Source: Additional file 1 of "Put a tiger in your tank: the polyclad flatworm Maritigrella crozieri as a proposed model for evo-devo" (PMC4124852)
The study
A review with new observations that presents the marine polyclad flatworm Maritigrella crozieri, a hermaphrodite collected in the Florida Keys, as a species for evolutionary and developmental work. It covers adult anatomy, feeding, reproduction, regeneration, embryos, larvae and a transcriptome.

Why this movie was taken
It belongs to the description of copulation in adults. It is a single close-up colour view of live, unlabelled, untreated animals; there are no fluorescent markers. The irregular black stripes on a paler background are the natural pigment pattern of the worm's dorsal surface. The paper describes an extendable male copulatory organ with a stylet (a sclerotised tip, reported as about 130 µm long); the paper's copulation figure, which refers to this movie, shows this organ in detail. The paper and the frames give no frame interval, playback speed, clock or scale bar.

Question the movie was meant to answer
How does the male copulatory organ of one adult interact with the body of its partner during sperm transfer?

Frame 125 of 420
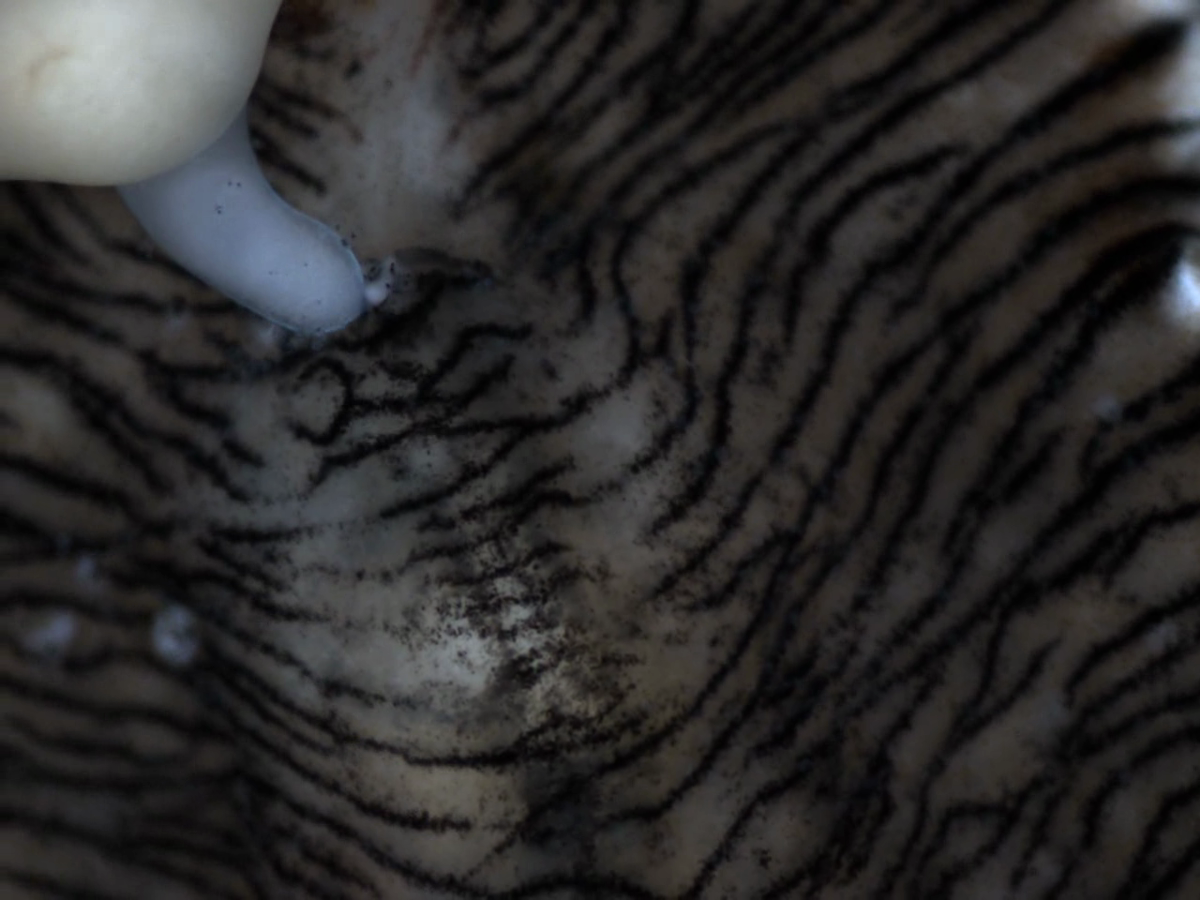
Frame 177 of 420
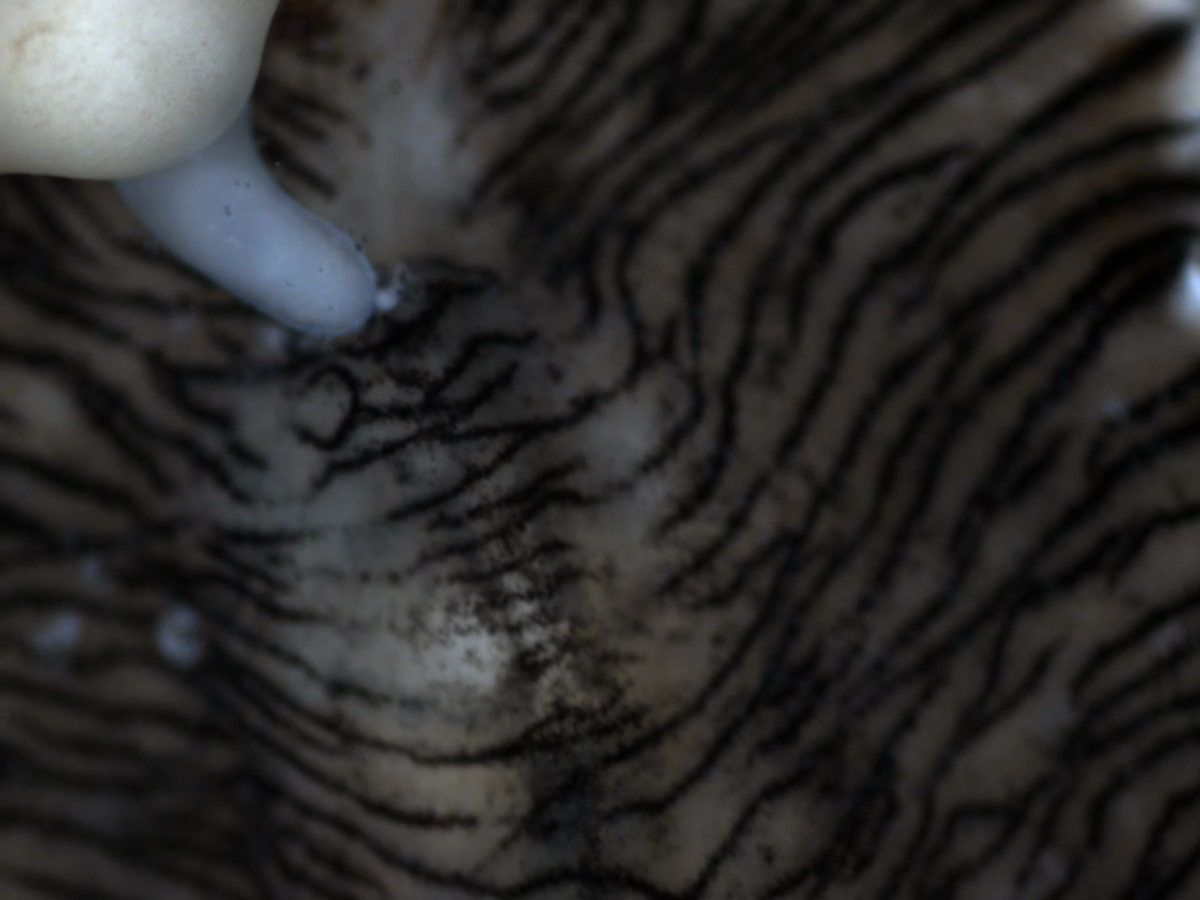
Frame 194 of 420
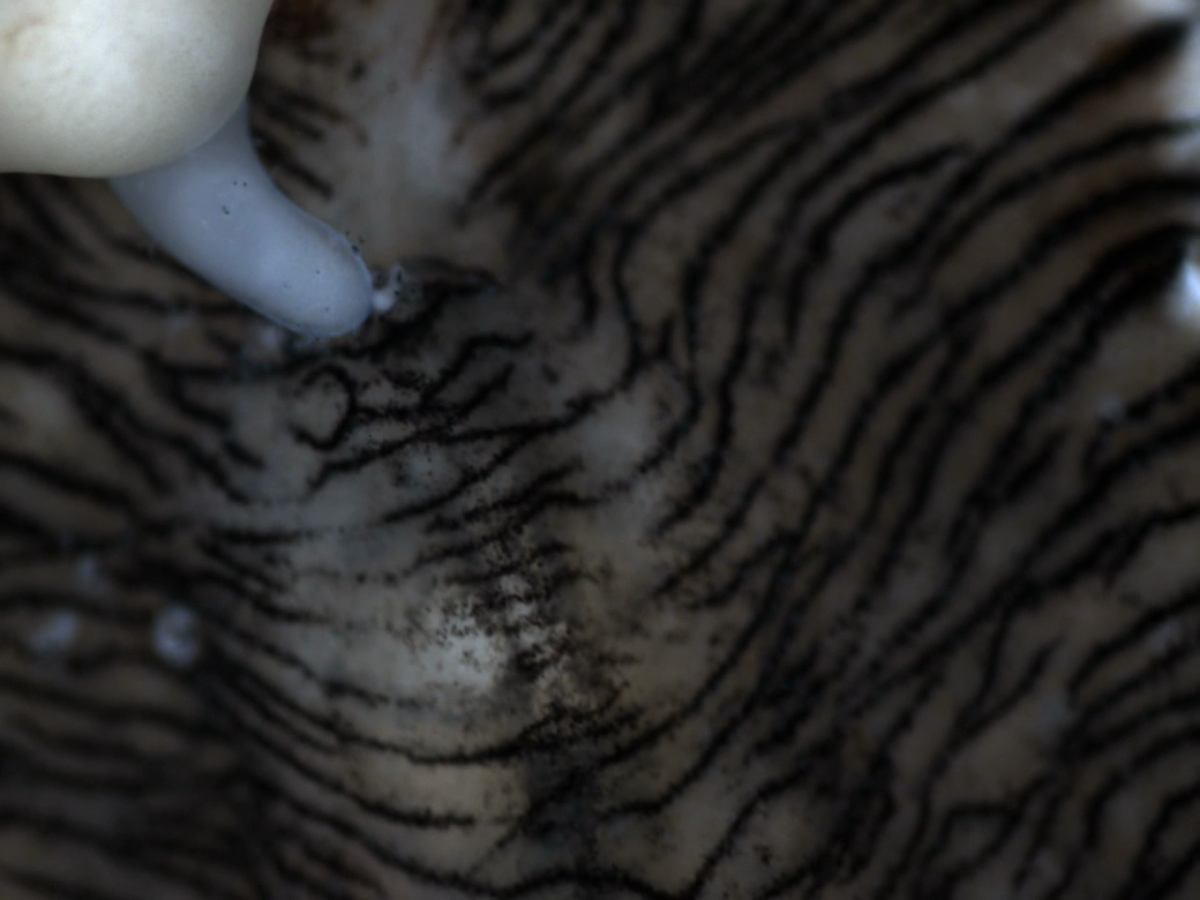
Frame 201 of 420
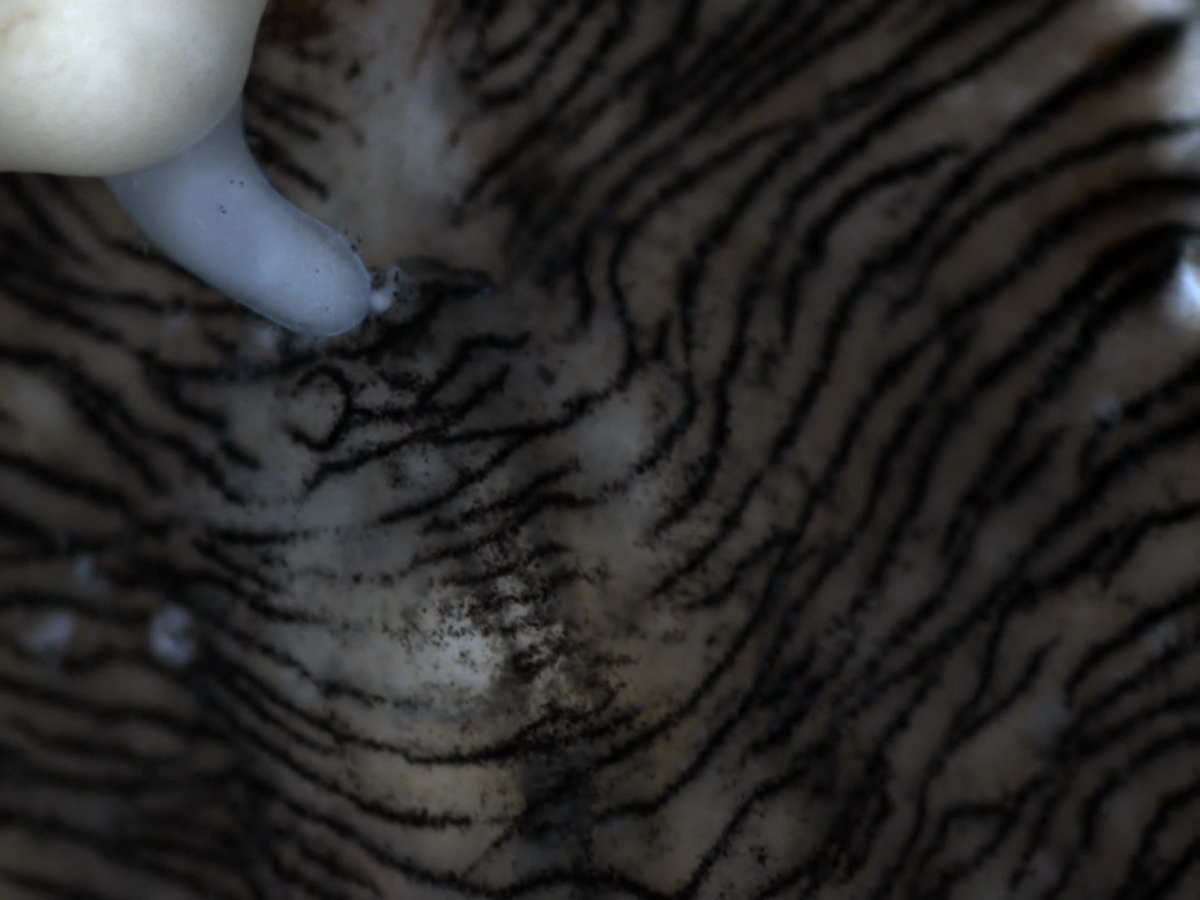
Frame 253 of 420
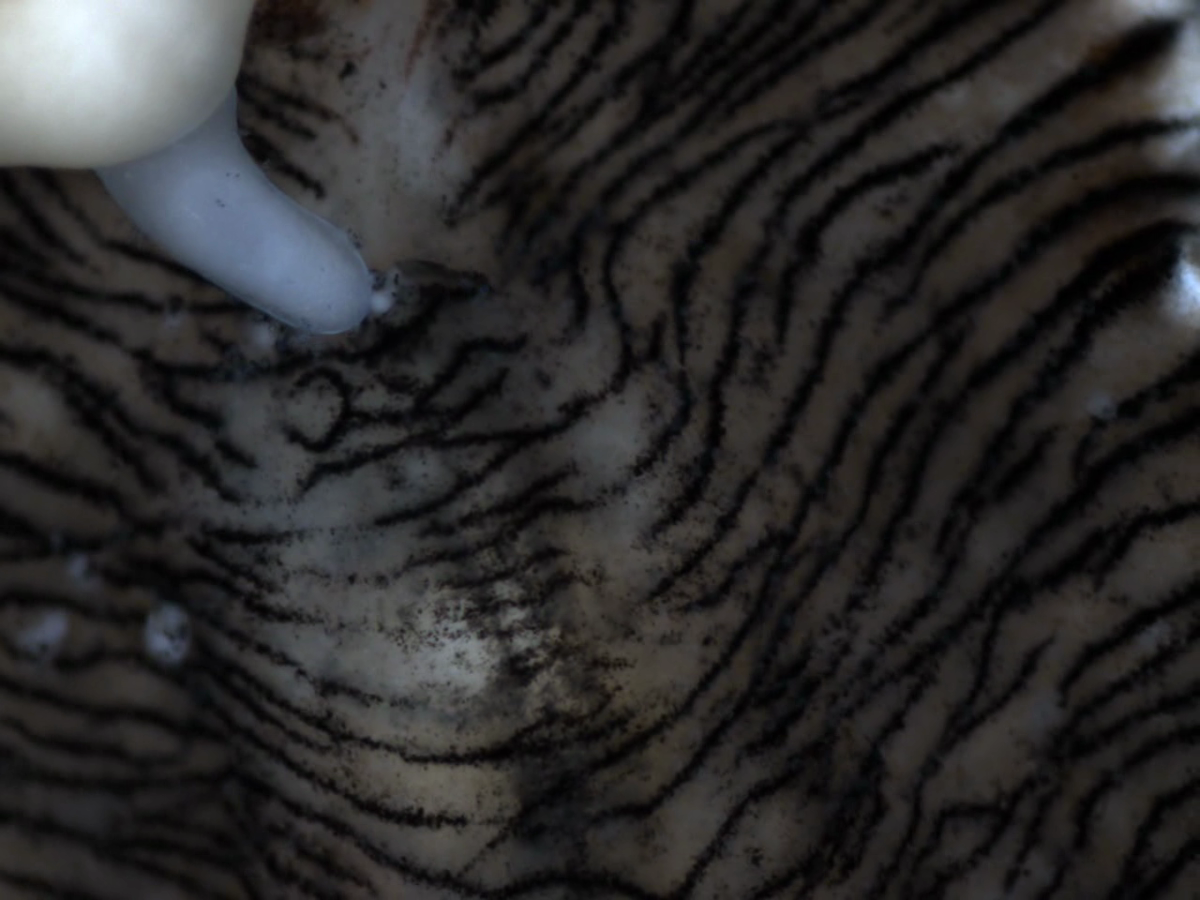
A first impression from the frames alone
The organ lengthens at both ends at once: the base backs off while the tip pushes further onto the partner. The frames show the base receding and uncovering shaft while the tip, droplet and clump move sideways, away from the looped stripe beneath. The droplet-to-loop gap looks about a tenth larger at the end than early on, by eye. Simple release of a push should let the tip relax, not carry local skin further along. I infer active elongation, perhaps circular muscle squeezing a fluid-filled tube, so 'unloading' may be the wrong reading. Passive straightening of a bowed shaft, or a change of tilt, remains possible.

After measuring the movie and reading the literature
Mating flatworm's organ seems to lengthen; cause unsettled
In one filmed mating of a marine flatworm, the visible part of the male organ grows about a sixth longer while its tip slides over the partner's skin, but the film cannot settle whether the organ really lengthens or mostly swings from a tilted to a flatter position.

The test that would settle this, a side view or a height scale, does not exist, and my substitute for it did not hold up. So the cause remains open. Everything here is one mating in one pair.

In the film a flatworm rests its blunt male organ on a partner's back. The first reader saw the base back away while the tip pushed on, and suggested active lengthening, perhaps by circular muscle.

The movement is seen. After registration on distant partner skin, between frames 125 and 413 the droplet and distal shaft move 24-32 px forward, a nearby looped stripe 11, and the donor's overhanging edge 21 px back. Visible length grows 16%, and the gap between proximal and distal specks 28%, with almost no turning in the image. One stated number fails: the droplet-to-loop gap grows only 3.5%. Most of its 13% gain from frame 49 came before frame 117, during a sideways swing.

The growth is uneven. Of three gaps between specks, two grow and one, near the tip, does not. The distal speck comes closer to the tip outline. A cylinder lying down from a tilt would do this: with equal parameters it fits the four specks to 1.4 px, against 2.8 px for a stretch, and predicts left-out specks better overall. But pitch plus 18% stretch fits equally well, and the rigid fit fails if the shaft ends flat.

Two measurements count against a confident pitching story. Focus order first seemed to show the pitch changing. Rerun with several thresholds, distal specks still blur first at frames 197-257, partway through the lengthening; only the last of four refocusing sweeps is mixed. So the shaft spans a height difference, but a change in it is not shown. Width also is not perfectly constant: mid-shaft is unchanged, yet some places near tip and base narrow by 3-7%. That is still less than a uniform constant-volume squeeze needs over most of the shaft (about 7-12%), so squeezing is disfavoured rather than excluded.

I favour pitching at about one half, true elongation with little change in width at about one third, and squeezing at about one tenth.

The source paper shows the organ extended, apparently this same mating, and describes gentle sperm deposition; it measures no length. Searches of open literature found no length measurements for polyclads. No other movie can test it. An extendable organ extending would be ordinary; interest is low.

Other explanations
(a) True elongation with little change in width (fluid inflow or eversion of more shaft), alone or with some pitching: about 33%. For: visible length +16%, wall moving toward the tip as in eversion, affine stretch rms 2.8, joint fit 1.4, persistence of focus order at f197-257. Against: distal pair does not stretch, worse leave-one-out. (b) Constant-volume squeezing by circular muscle, as first proposed: about 10%. Needs about 7% narrowing for +16% or 12% for +28%; mid-shaft width is unchanged, though near the tip and near the base the outline narrows by 3-7%, so not excluded locally. (c) Only the donor's edge drawing back: about 5% alone; it recedes 21 px but specks also spread. (d) In-plane straightening of a bow: under 1%, worth under 1 px. (e) Drift, zoom or focus magnification: under 1%; scale change under 0.7%, and loop-fork distance falls about 3% while shaft spacing gains 28%.

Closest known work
Nearest, opened: PMC4124852 (source): same species and apparently the same mating; the organ is already described as extendable and shown extended. Left as new: only that, in this one event, the visible length grows about 16% while the tip is on the partner. PMC1934903 (opened): sea slug Elysia timida, penis elongated during mating; different phylum, no length kinematics in passages read. PMC2876153 (opened): same species, no match for copulation terms. PMC8822660, PMC8802240 (abstracts only): Macrostomum mating modes. Searches gave nothing closer; older polyclad literature outside PubMed Central was not reachable.

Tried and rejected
The focus-order test as first run seemed to show that pitch changed; rejected as proof because it depended on the choice of baseline. Blue-excess mask area: rejected, as exposure and the grey base change the outline. Centre-line tip detection late on merges with the droplet; replaced. Base edge at f165-177: detection failure. Bow straightening: under 1 px. Registration scale as a focus gauge: not monotonic. Rigid cylinder ending flat: rms 12 px.

